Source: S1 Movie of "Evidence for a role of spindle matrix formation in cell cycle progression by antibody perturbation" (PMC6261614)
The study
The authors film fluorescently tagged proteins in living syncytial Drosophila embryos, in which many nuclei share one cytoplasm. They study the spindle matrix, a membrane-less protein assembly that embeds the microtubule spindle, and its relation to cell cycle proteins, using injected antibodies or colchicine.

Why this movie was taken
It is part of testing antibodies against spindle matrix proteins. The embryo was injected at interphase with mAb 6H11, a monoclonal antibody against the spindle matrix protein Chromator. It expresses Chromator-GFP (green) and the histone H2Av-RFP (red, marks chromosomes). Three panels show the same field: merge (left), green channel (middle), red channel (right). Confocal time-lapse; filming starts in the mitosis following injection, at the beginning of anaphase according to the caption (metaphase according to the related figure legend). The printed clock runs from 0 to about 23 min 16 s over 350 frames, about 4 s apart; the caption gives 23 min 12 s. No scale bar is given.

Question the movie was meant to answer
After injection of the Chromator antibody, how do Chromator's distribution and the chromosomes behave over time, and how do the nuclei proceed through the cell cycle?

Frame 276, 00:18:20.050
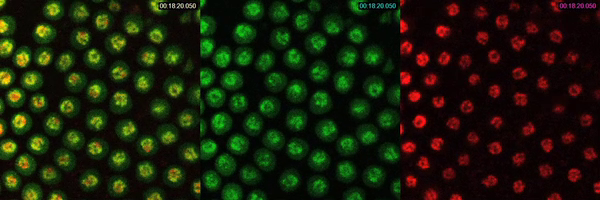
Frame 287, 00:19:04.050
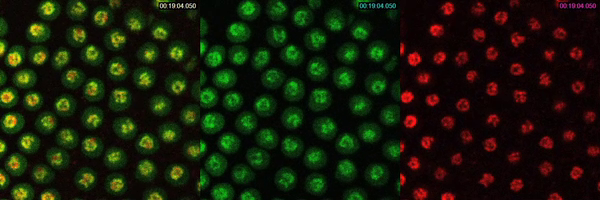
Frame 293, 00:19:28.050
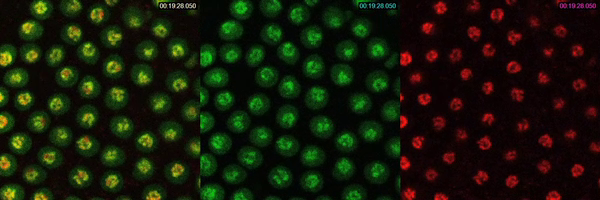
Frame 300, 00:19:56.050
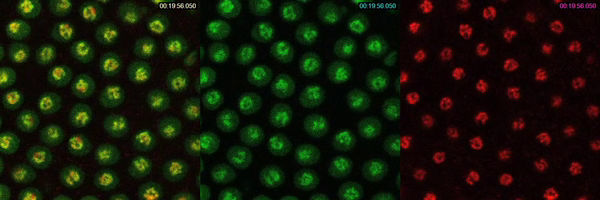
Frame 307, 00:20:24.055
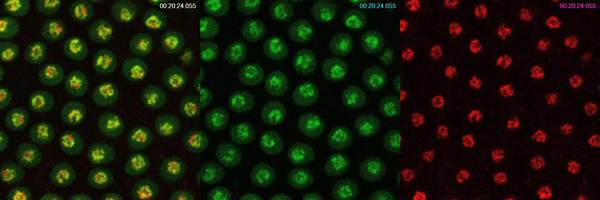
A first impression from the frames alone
Condensed nuclei keep enlarging while their chromatin cluster does not. Seen: after little change in width from about 10 to 18 min, nuclei widen by roughly 15% by the end. The H2Av cluster hardly widens, so a growing dim Chromator zone opens around it. Inference: import may continue behind an intact envelope, so nuclear size is uncoupled from chromatin state. Nuclei could also simply flatten as the cortex spreads at the same time.

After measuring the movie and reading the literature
Arrested nuclei widen as the nuclei spread apart
In one fly embryo halted before division, all 27 nuclei followed widened late while their condensed chromosome cluster on average did not, just as neighbouring nuclei moved apart; a single optical plane cannot tell whether they grew or flattened.

What cannot be answered comes first: every movie is a single optical plane without an import reporter, so neither nuclear volume nor continued import was tested, and spreading of the nuclear layer was never manipulated.

The observation itself is sound in this embryo. Blocking Chromator holds nuclei before envelope breakdown with condensed chromosomes. With an outline set by the dim nucleoplasm, median diameter stays near 21.5 px from about 13.7 to 18 min and reaches 24.5 px near the end, +14%. All 27 nuclei followed gained area (median 1.24-fold); the median cluster did not (0.96-fold, though 9 of 27 rose). Edge sharpness barely changes.

The timing changes the reading. During the flat period the layer was compressed to 0.85 of its area; during the widening it expanded 1.47-fold. Smoothed rates correlate at r=0.83 with no lag of size behind spreading. In two of three other arrested embryos, S2 and S11, the largest widening also falls in the largest spreading. They carry no histone marker, so they support the timing, not the condensed-state claim. The one other embryo with histone, S8, does not spread late and does not widen late.

Several results count against spreading as the whole story. In S4 the largest late widening precedes the largest spreading. Within the main embryo local stretch does not predict which nuclei grow (rho 0.11, n=27). Control nuclei in S3 grow in interphase at nearly constant spacing, S11 nuclei gain 7% without spreading, and nuclei in S2 and S11 do not narrow to match when crowded again. S8 nuclei widened during condensation as spacing fell. Chromator dimming was no steeper during widening than before it, so intensity cannot separate flattening from growth.

I therefore hold co-timing as seen, spreading as the likelier trigger (about 55%), and the split between reshaping and volume gain as open. Width is separable from cluster size; volume is unknown.

The paper reports enlargement of arrested nuclei (+42% in another embryo) as a sign of normal replication, and its Fig 1B shows the larger late nuclei without comment. In the passages read I found nothing on the late surge. Because widening here comes minutes after condensation and tracks spacing, late size is a doubtful readout of replication (inference). The nearest result, PMC5374399, shows in three dimensions that density limits late interphase nuclear growth in fly embryos. This looks like a further case, in condensed arrested nuclei of one embryo. Z-stacks through the spreading phase would settle it.

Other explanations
1. Steady growth by import behind an intact envelope, independent of spacing. For: S11 +7% diameter without spreading; S3 grows at near-constant spacing; whole-slice Chromator in S1 did not fall (tracked ratio 1.11, 21 of 27 rose). Against: pause and surge in S1; S8 flat late. Import untested. About 28%.
2. Focal-plane drift towards the nuclear equator as the layer moves in depth. For: single plane. Against: edge blur steady, 27 of 27 grew, cluster unchanged. About 12%.
3. Magnification change. Against: cluster does not enlarge. About 1%.
4. Replication-driven growth, the authors' reading. Fits interphase growth; unlikely minutes after condensation. About 4%.

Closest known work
Nearest: PMC5374399 (opened, passages): 3D volumes in living fly embryos; growth follows DNA content in early interphase, and nuclear density constrains volume in late interphase. Same: nuclear size falls with crowding in this embryo. Differs: interphase nuclei compared between embryos. What is left as new: one embryo in which arrested nuclei with condensed chromosomes widen as density drops over time, seen in 2D only.
PMC12356907 (opened, passages): nuclear volume from colloid osmotic pressure of imported proteins plus chromatin pressure. Differs: a general framework; no fly arrest in the passages read.
PMC7608951 (opened, word search): cyclin/Cdk1-arrested fly embryos; no match for nuclear size terms.
Abstracts only: PMC9259616, cricket nuclear speed and cycle length vary with density; PMC13434721, condensation raises envelope tension.

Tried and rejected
- First segmentation run returned no output; rerun.
- Chromator intensity to separate flattening from growth: the decline is no steeper during widening than before. Isotropic growth with fixed content would predict about a 28% fall (inference), so pure dilution is unlikely, but flattening and growth with matching import stay equal; bleaching and focus are mixed in.
- Local stretch per nucleus: no relation over the full interval (rho 0.11); some short intervals positive (0.39 and 0.52), others near zero (0.05).
- S2 intervals after frame 484 swing (nuclear ratio 1.06, 0.85, 1.12), so late S2 area steps are noisy.
- S8 outlines rest on a noisy, brightening Cyclin B signal: weak support.
- S4 late frames: 10-14 nuclei and focus changes.

